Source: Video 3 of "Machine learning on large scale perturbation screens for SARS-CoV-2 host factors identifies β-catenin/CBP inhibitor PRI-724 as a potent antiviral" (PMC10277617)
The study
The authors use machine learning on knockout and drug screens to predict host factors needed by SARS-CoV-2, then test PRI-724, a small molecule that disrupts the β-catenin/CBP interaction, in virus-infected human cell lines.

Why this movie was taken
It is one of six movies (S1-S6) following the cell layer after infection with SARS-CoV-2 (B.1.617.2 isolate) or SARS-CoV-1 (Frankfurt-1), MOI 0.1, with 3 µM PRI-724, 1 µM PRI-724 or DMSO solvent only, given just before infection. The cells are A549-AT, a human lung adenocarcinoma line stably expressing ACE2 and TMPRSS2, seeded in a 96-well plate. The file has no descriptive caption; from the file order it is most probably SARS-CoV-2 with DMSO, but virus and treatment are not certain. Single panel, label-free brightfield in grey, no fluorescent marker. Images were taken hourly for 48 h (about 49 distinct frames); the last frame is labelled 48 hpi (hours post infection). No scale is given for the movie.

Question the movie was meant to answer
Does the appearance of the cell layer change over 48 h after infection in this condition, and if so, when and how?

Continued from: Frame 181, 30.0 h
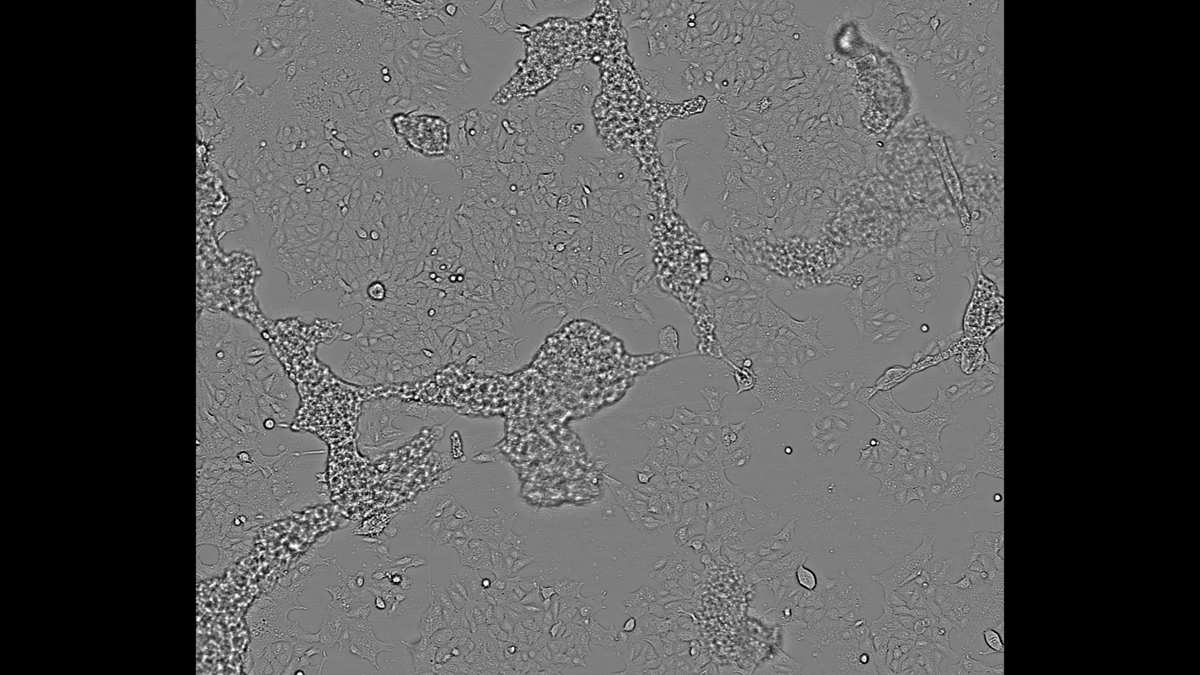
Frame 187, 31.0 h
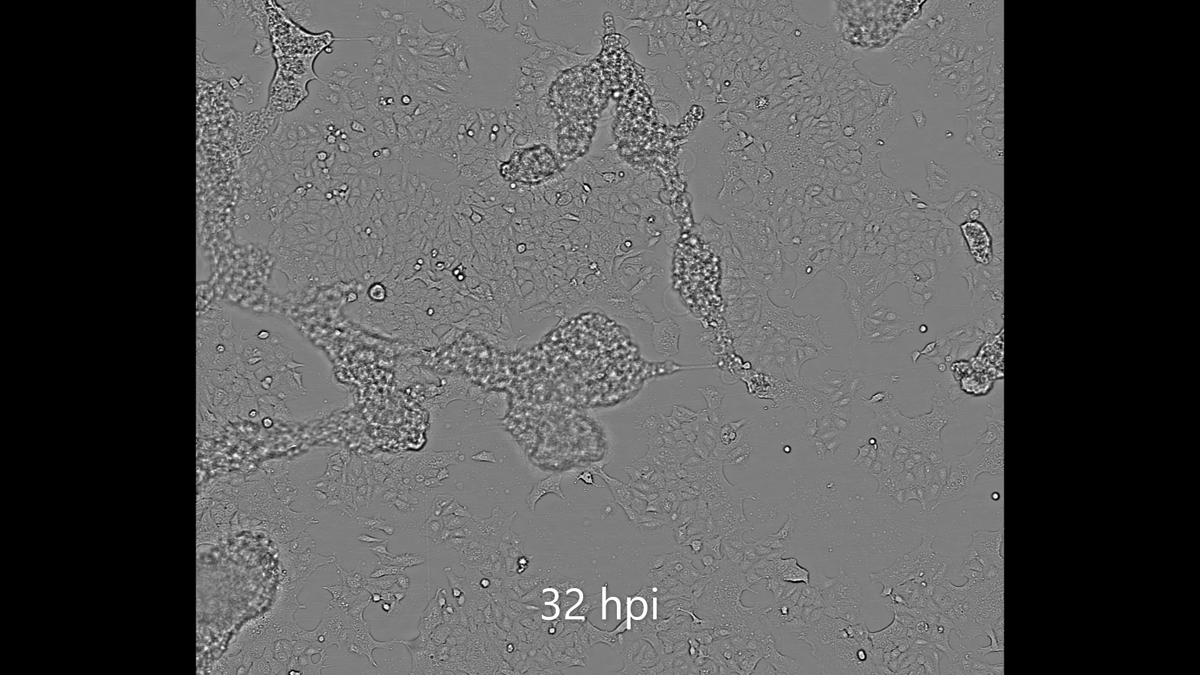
At 31 h, the syncytial network is separating into rounded, weakly held masses. The cord joining the central mass to its neighbour has thinned to little or nothing and may already have parted, as expected when a contractile strand under tension fails. The neighbour pulls in its free lobe and folds its edge, while a thread still tethers the central mass to the upper cord. The central mass's lower lobe is rounder and more blurred, and its retreat reveals spread cells where it had lain, so some unfused cells had survived beneath it.

The peeled mass and the blurred clump have left their sites, probably afloat, and the late-collapsing body has lost its long arm. Near another edge, an area that was flat, granular and dotted with dark granules at 30 h is now a concave-sided mass tethered by a thin fibre, so one more territory has collapsed where it lay.

Unfused islands remain attached. One irregular cluster of refractile bodies among them may be a dying cell, but this is not widespread death.

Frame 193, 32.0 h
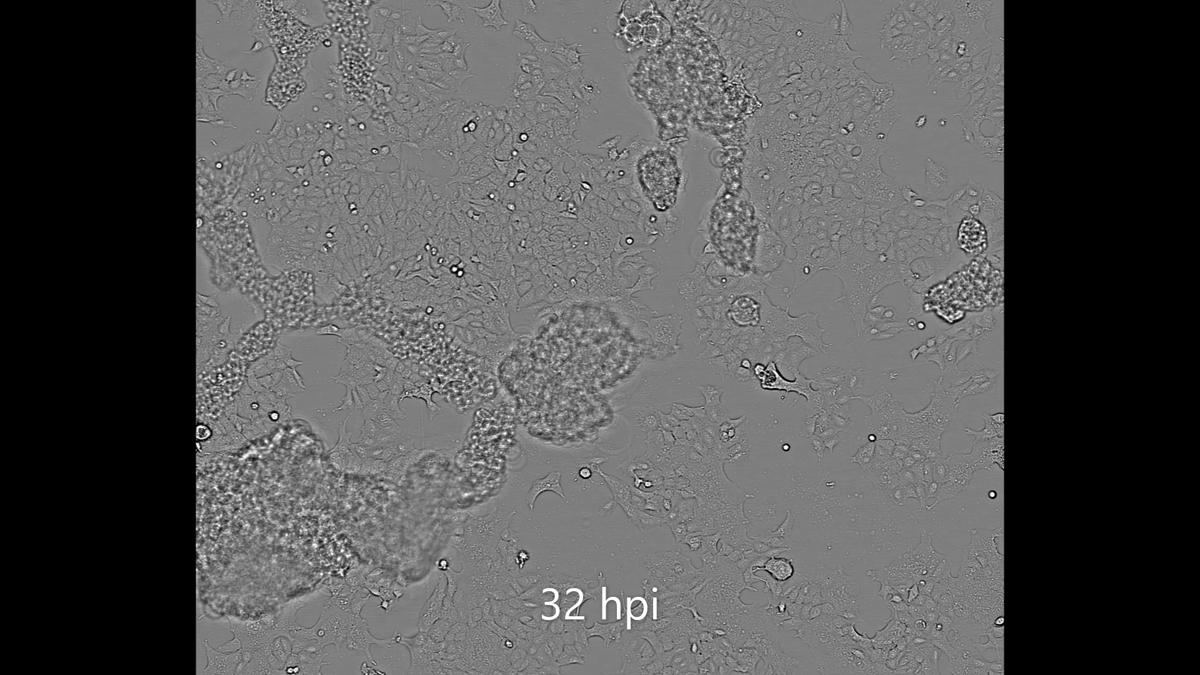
The syncytial masses are now coming loose and moving as floating rafts, still near 32 hpi by the movie's label. The thread between the central mass and the upper cord has gone. The cord's spindle-shaped body has pulled back toward the upper mass, leaving a refractile remnant at its old foot, which suggests that stored tension was released when the anchor or thread failed. The upper mass's two arms gather into one broad body, with one end lobe almost pinched off. Large clear bubbles at its far end may be blebs from failing membrane.

The central mass compacts and blurs as it lifts. Neighbouring masses shift too far for slow contraction alone, so fluid flow probably carries them. Their new contact with the central mass does not show renewed fusion.

Polygonal cells lie exposed where these masses rested, still spread and attached. Among them, an angular cell or small syncytium has rounded up, perhaps detaching, so damage may continue at a smaller scale.

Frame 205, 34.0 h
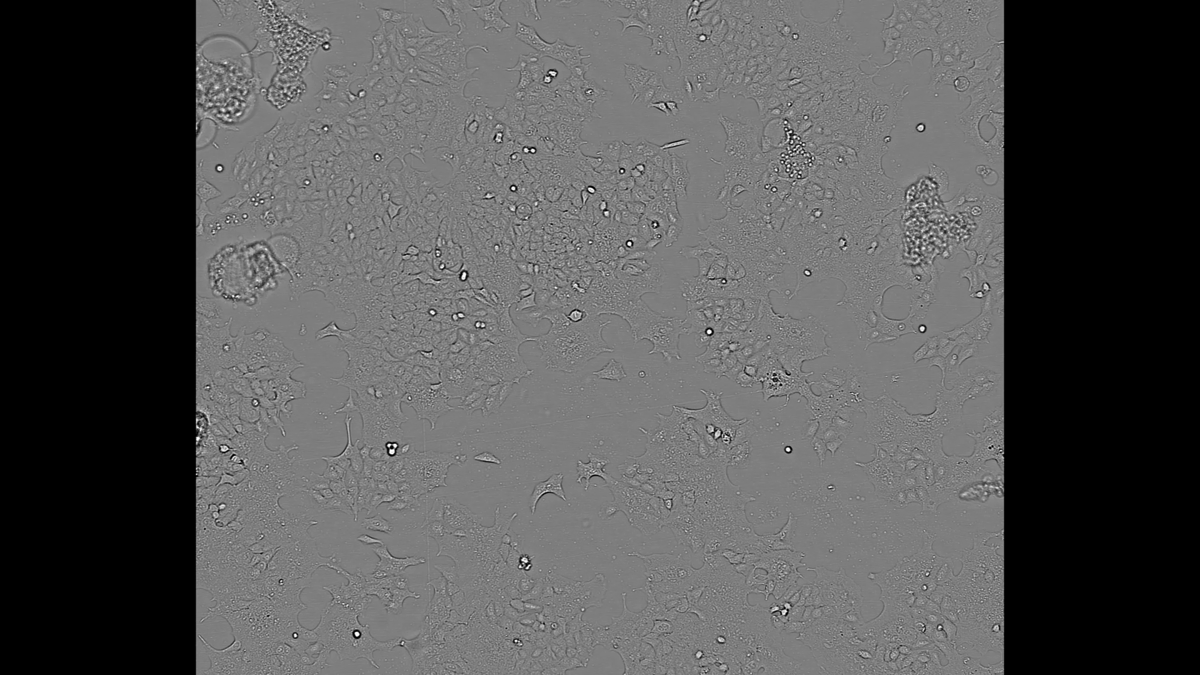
The contracted syncytia leave this part of the well as whole rafts rather than dying in place. The central mass and the network joined to it leave within one hour, and the upper mass and its arms follow in the next. This speed fits fluid carrying away tissue whose last anchors had failed; contraction would take longer. Fusion had thus turned many infected cells into one mechanical unit that could detach together. Not all fused tissue is lost: the mass that collapsed near one edge at 31 h stays anchored on its spot, and flat, granular areas with indistinct borders still lie between the islands, so residual or renewed fusion is likely.

Some remaining masses are ballooning: one sits inside a large, thin-walled clear blister and another carries a smaller one. Probably their membrane has separated from a failing cortex as water enters, a sign of late, lytic injury. A patch of small refractile spheres beside the departed upper mass may be shed blebs.

The islands stay attached, with concave free edges around wide bare plastic and round, paired cells that suggest continuing division; survival does not prove these cells uninfected.

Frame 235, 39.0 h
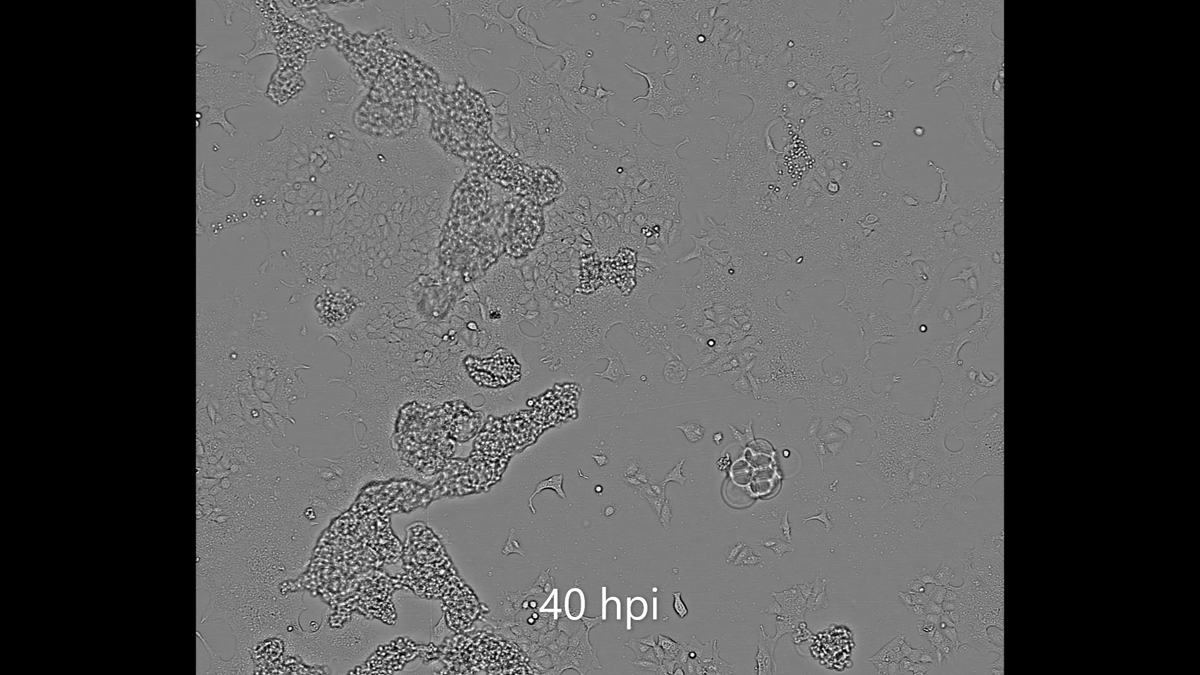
Two things now happen at once: a second wave of syncytial collapse strips the lower part of the sheet, and islands spared by the first wave begin to fuse. Soon after 34 h, flat, granular areas there contract into concave-sided cords, confirming that they were largely fused. One cord draws in its thin arms and thickens over the next two hours, leaving spread single cells and small islands on bare plastic.

Across the side of the sheet around the patch of small spheres, polygonal islands lose their borders and merge into one flat, granular layer. Polygonal texture there falls from about 55% to 30% of the area while bare plastic stays near 10–14%, so these cells are fusing rather than retracting. For many cells, escape from the first wave was only a delay. The central island also loses borders along its margins, and fewer round, paired cells suggest less division.

Large masses appear and vanish between hourly frames, including one covered in rounded blebs; they are probably drifting rafts, so the branched strands now lying over surviving cells need not have formed there. A cluster of clear blisters suggests membrane failure; in other work, spike-induced syncytia form membrane bubbles and die by pyroptosis (PMC8384103). An isolated arched cell stays put while narrowing, showing that attachment can survive near complete local loss of neighbours.

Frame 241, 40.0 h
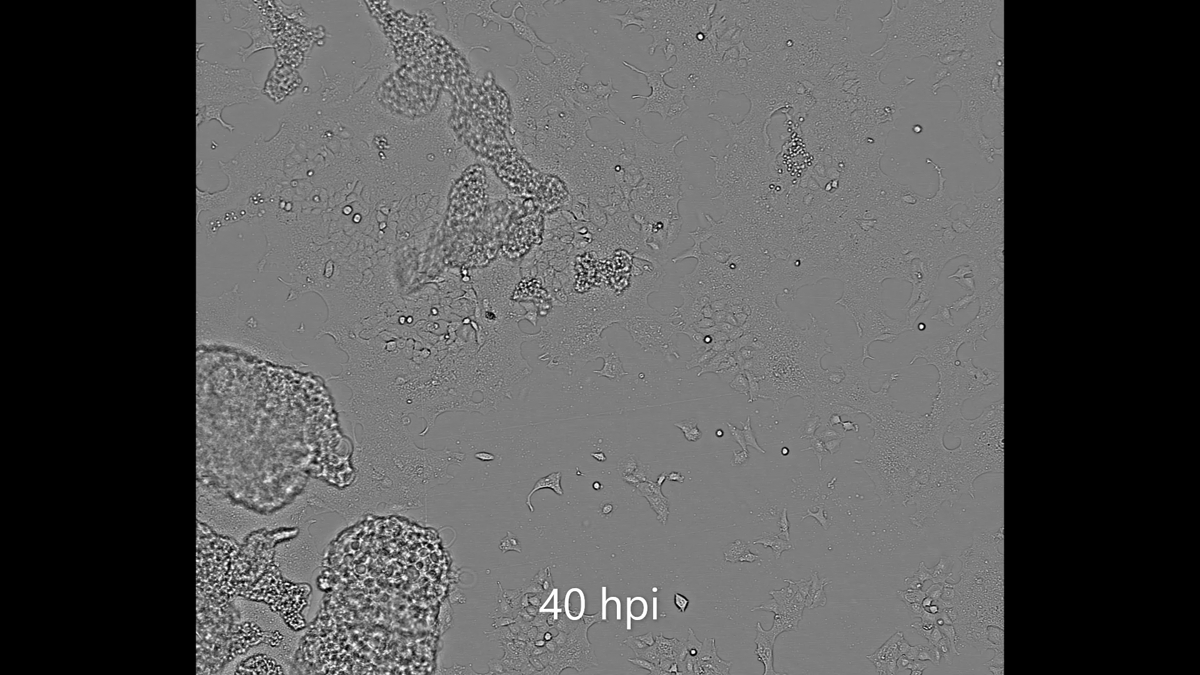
The detached syncytia are now moving as loose, rounding rafts, while the surviving cells below hold their places. Within this hour the long branched strand over the lower sheet leaves, and two much larger, convex masses occupy the area beside it. A change this large suggests drift and perhaps folding or clumping of rafts; renewed fusion cannot be inferred. Smooth convex outlines contrast with the earlier concave, anchored cords, as expected once tension has no substrate to pull against. One mass is packed with coarse spheres, possibly blebs, vacuoles or rounded cells, and thin blisters at both margins probably mark continuing membrane failure. The upper raft shifts and shortens only modestly, so some contact may still restrain it.

The departed strand exposes spread, polygonal cells and a flat, granular area that may be uncollapsed syncytium. The arched cell remains attached, and a nearby triangular cell shortens. Several round, paired cells in the central island suggest that division persists, although some angular, refractile cells there may be detaching.

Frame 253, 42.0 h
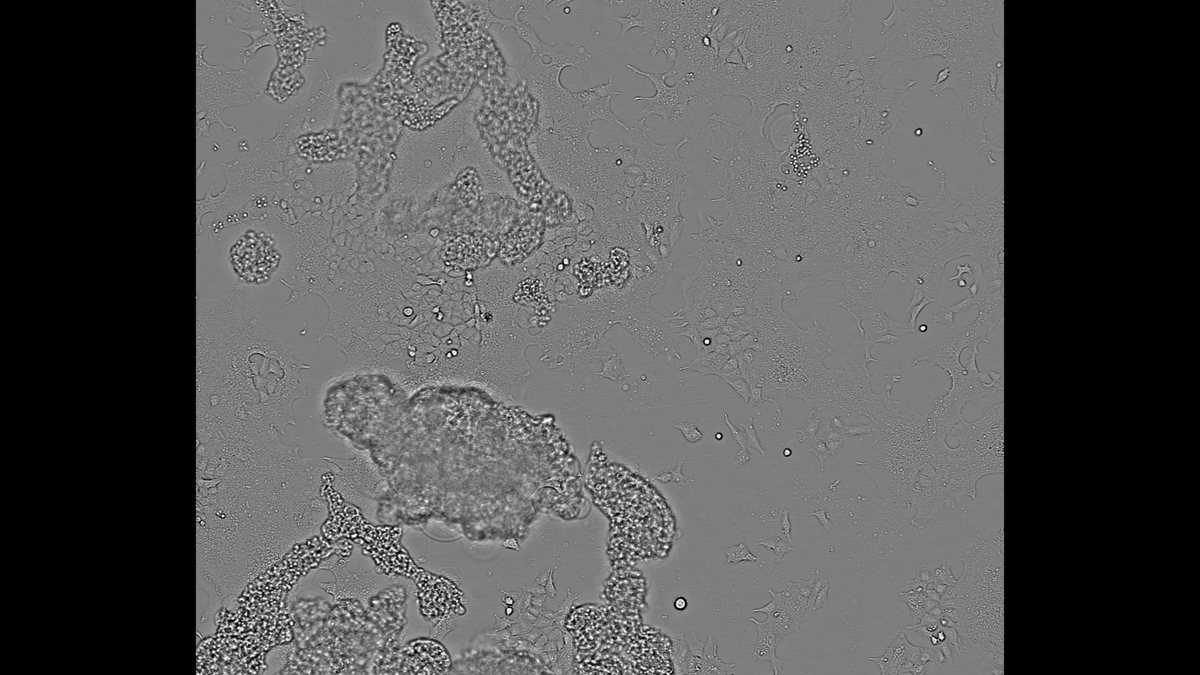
The detached syncytia keep circulating as rafts, while the cells they pass over stay attached. By 41 h both large convex masses have left, exposing spread cells with long processes and a flat, granular area that may be residual syncytium. By 42 h a still larger, lobed mass and several coarse, branched ones lie over the lower sheet. Bare plastic and single cells cannot build such tissue in an hour, so these are drifting rafts, perhaps clumped together. The arched cell's outline still shows through the largest mass, direct evidence that the raft floats above a surviving cell. Thin blisters along its margin fit continuing membrane failure.

The upper raft barely moves until 41 h, then shifts as another mass arrives beside it, so any remaining hold is weak. One angular, refractile cell rounds up by 41 h and stays a sphere in place; mitosis or early death could explain this. The central island stays polygonal, with a few round pairs suggesting continued division.

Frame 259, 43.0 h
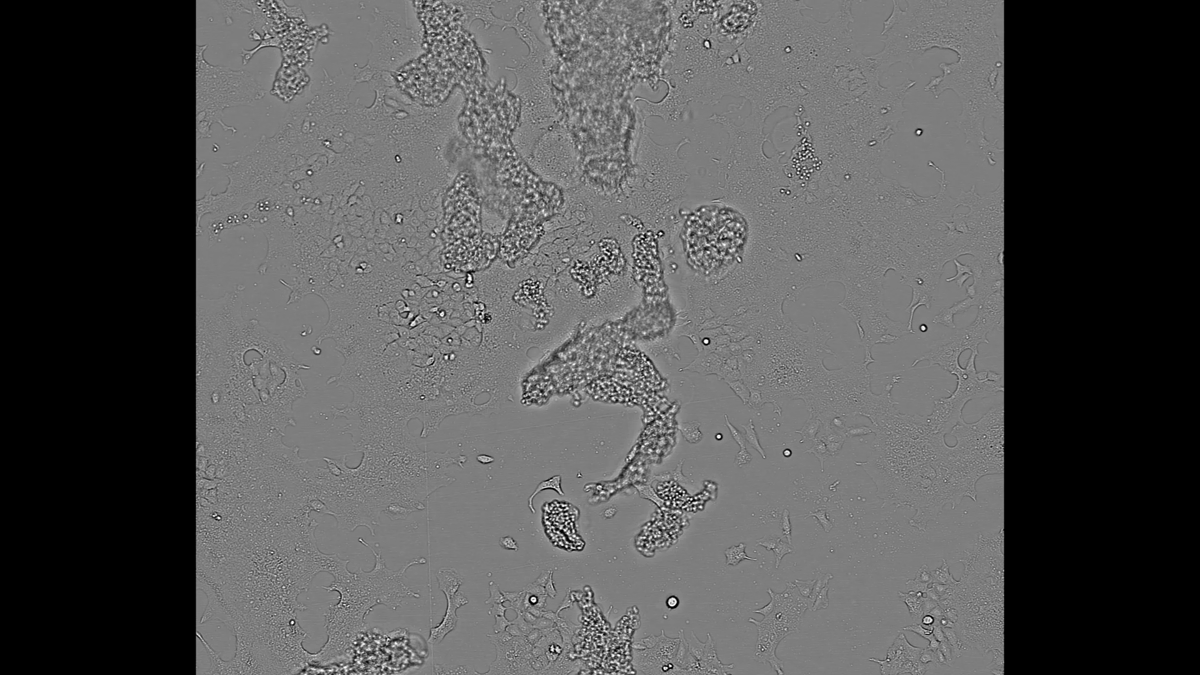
The detached syncytia are still circulating, and the cells beneath survive their passage. The large lobed raft has left within the hour, and a long branched strand now lies across the middle of the sheet, with another broad mass near the upper edge. Drift and refolding explain this better than new fusion. The upper raft loses a lobe but partly keeps its place, as do two small clumps beside the central island, so some masses are still tethered or have settled.

The arched cell, now uncovered, remains attached with a triangular body and a curved tail, and small spindle-shaped cells persist nearby on bare plastic. The raft's departure also exposes a broad, flat, granular area with concave edges and tapering processes, probably residual syncytium still under tension.

A refractile sphere near the lower islands shifts slightly while spread neighbours do not, so it is weakly held; it may be dying, although mitotic rounding also loosens adhesion. The central island keeps its polygonal cells and some round pairs, which suggests continuing division.

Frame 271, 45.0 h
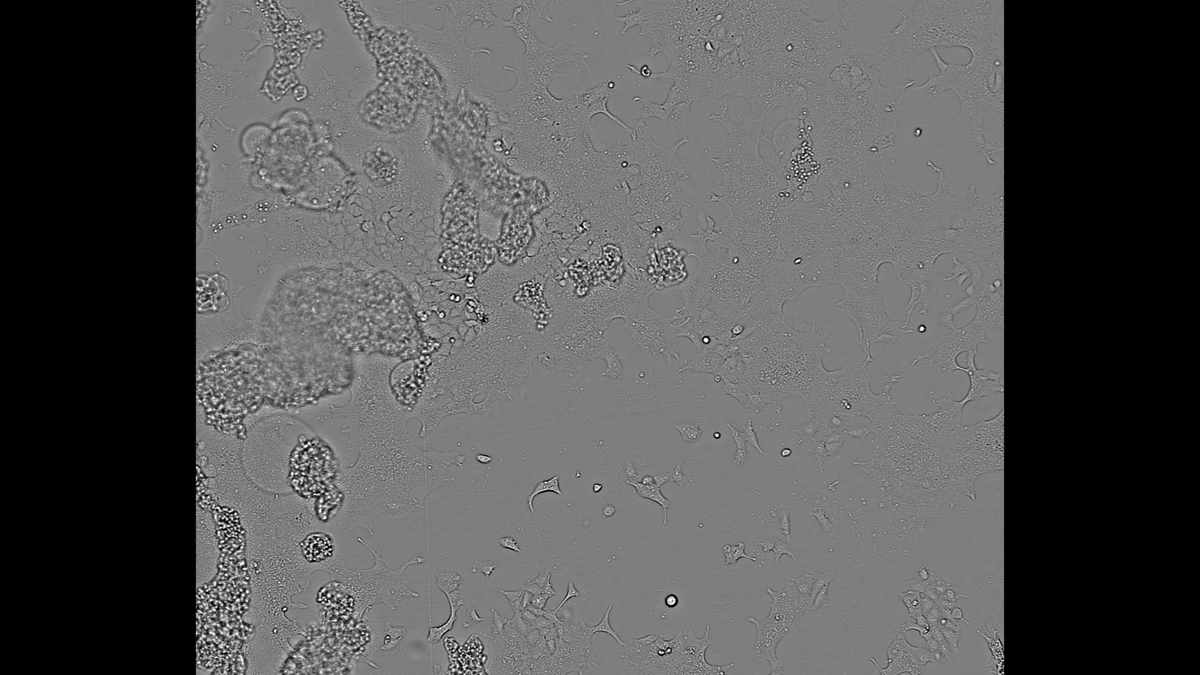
The detached syncytia are swelling as they drift, while the tissue they uncover is still attached. By 44 h the long strand and most of the masses around it have left; a blistered ball then crosses and is gone an hour later, when large rafts crowd one side of the field. One carries several wide domes and a smaller mass bulges into a thin-walled sphere, probably water-swollen membrane that has lost cortical support. The branched raft swings its upper end while its lower loop stays over the central island, so it is still tethered or resting there.

Near the opposite edge, a small residual syncytium or cell group contracts into a branched star between 44 and 45 h, so collapse continues on a small scale. Spread cells lie where the strand had been; in one uncovered cluster a cell draws its lower process into a thin fibre. The arched cell broadens slightly. One round cell in a lower island is no longer seen by 45 h; it may have divided and flattened, or washed away.

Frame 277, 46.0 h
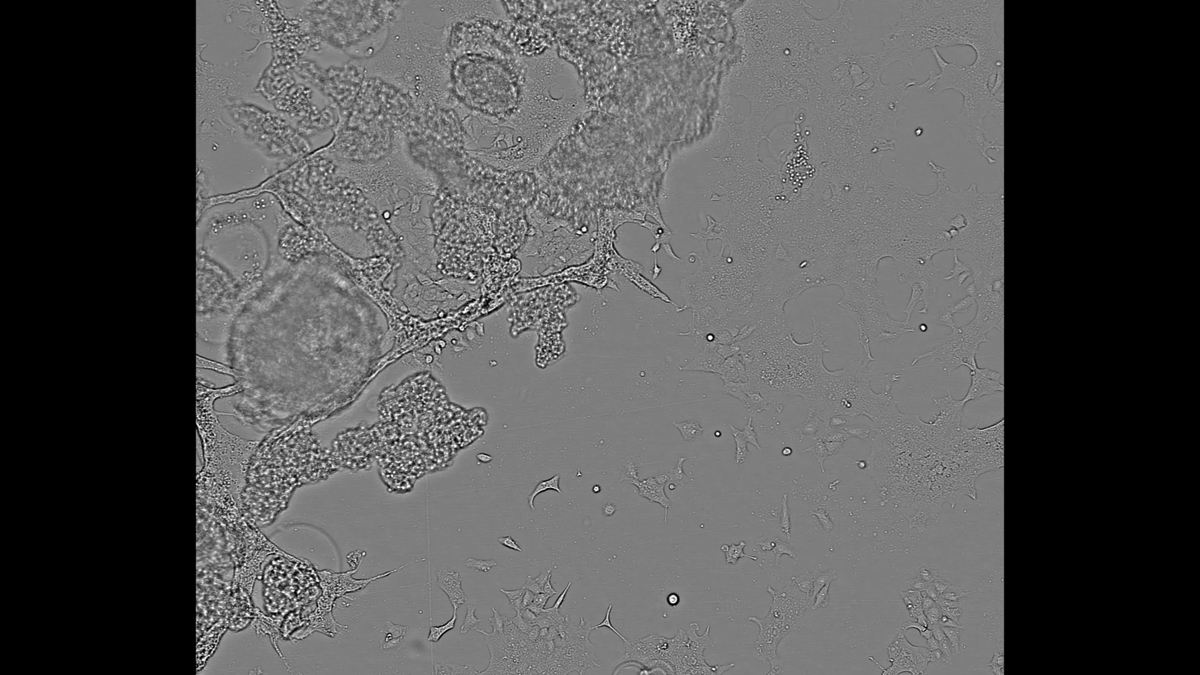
Another large syncytium has collapsed within this hour, confirming that the flat, granular area below the central island was fused tissue still under tension. It has pulled into a long, thick cord with branches and smooth, concave edges, leaving featureless plastic on one side. Its shared actomyosin cortex probably overcame weakening adhesions, as in the earlier waves, so collapse is still reaching late syncytia near two days after infection. The cord tapers into arms toward its ends, which suggests that some anchors hold. Flat, granular areas on the opposite side remain spread, so failure still follows separate fused territories.

The central island is now partly hidden or disrupted by cords and rafts; a few small cells lie exposed beside the cord. A huge, blurred ball and other coarse masses have probably drifted in above the layer.

Away from the collapse, the arched cell stays attached. One small, star-shaped cell spreads into an oval while another narrows into a spindle, so isolated survivors still remodel their adhesions.

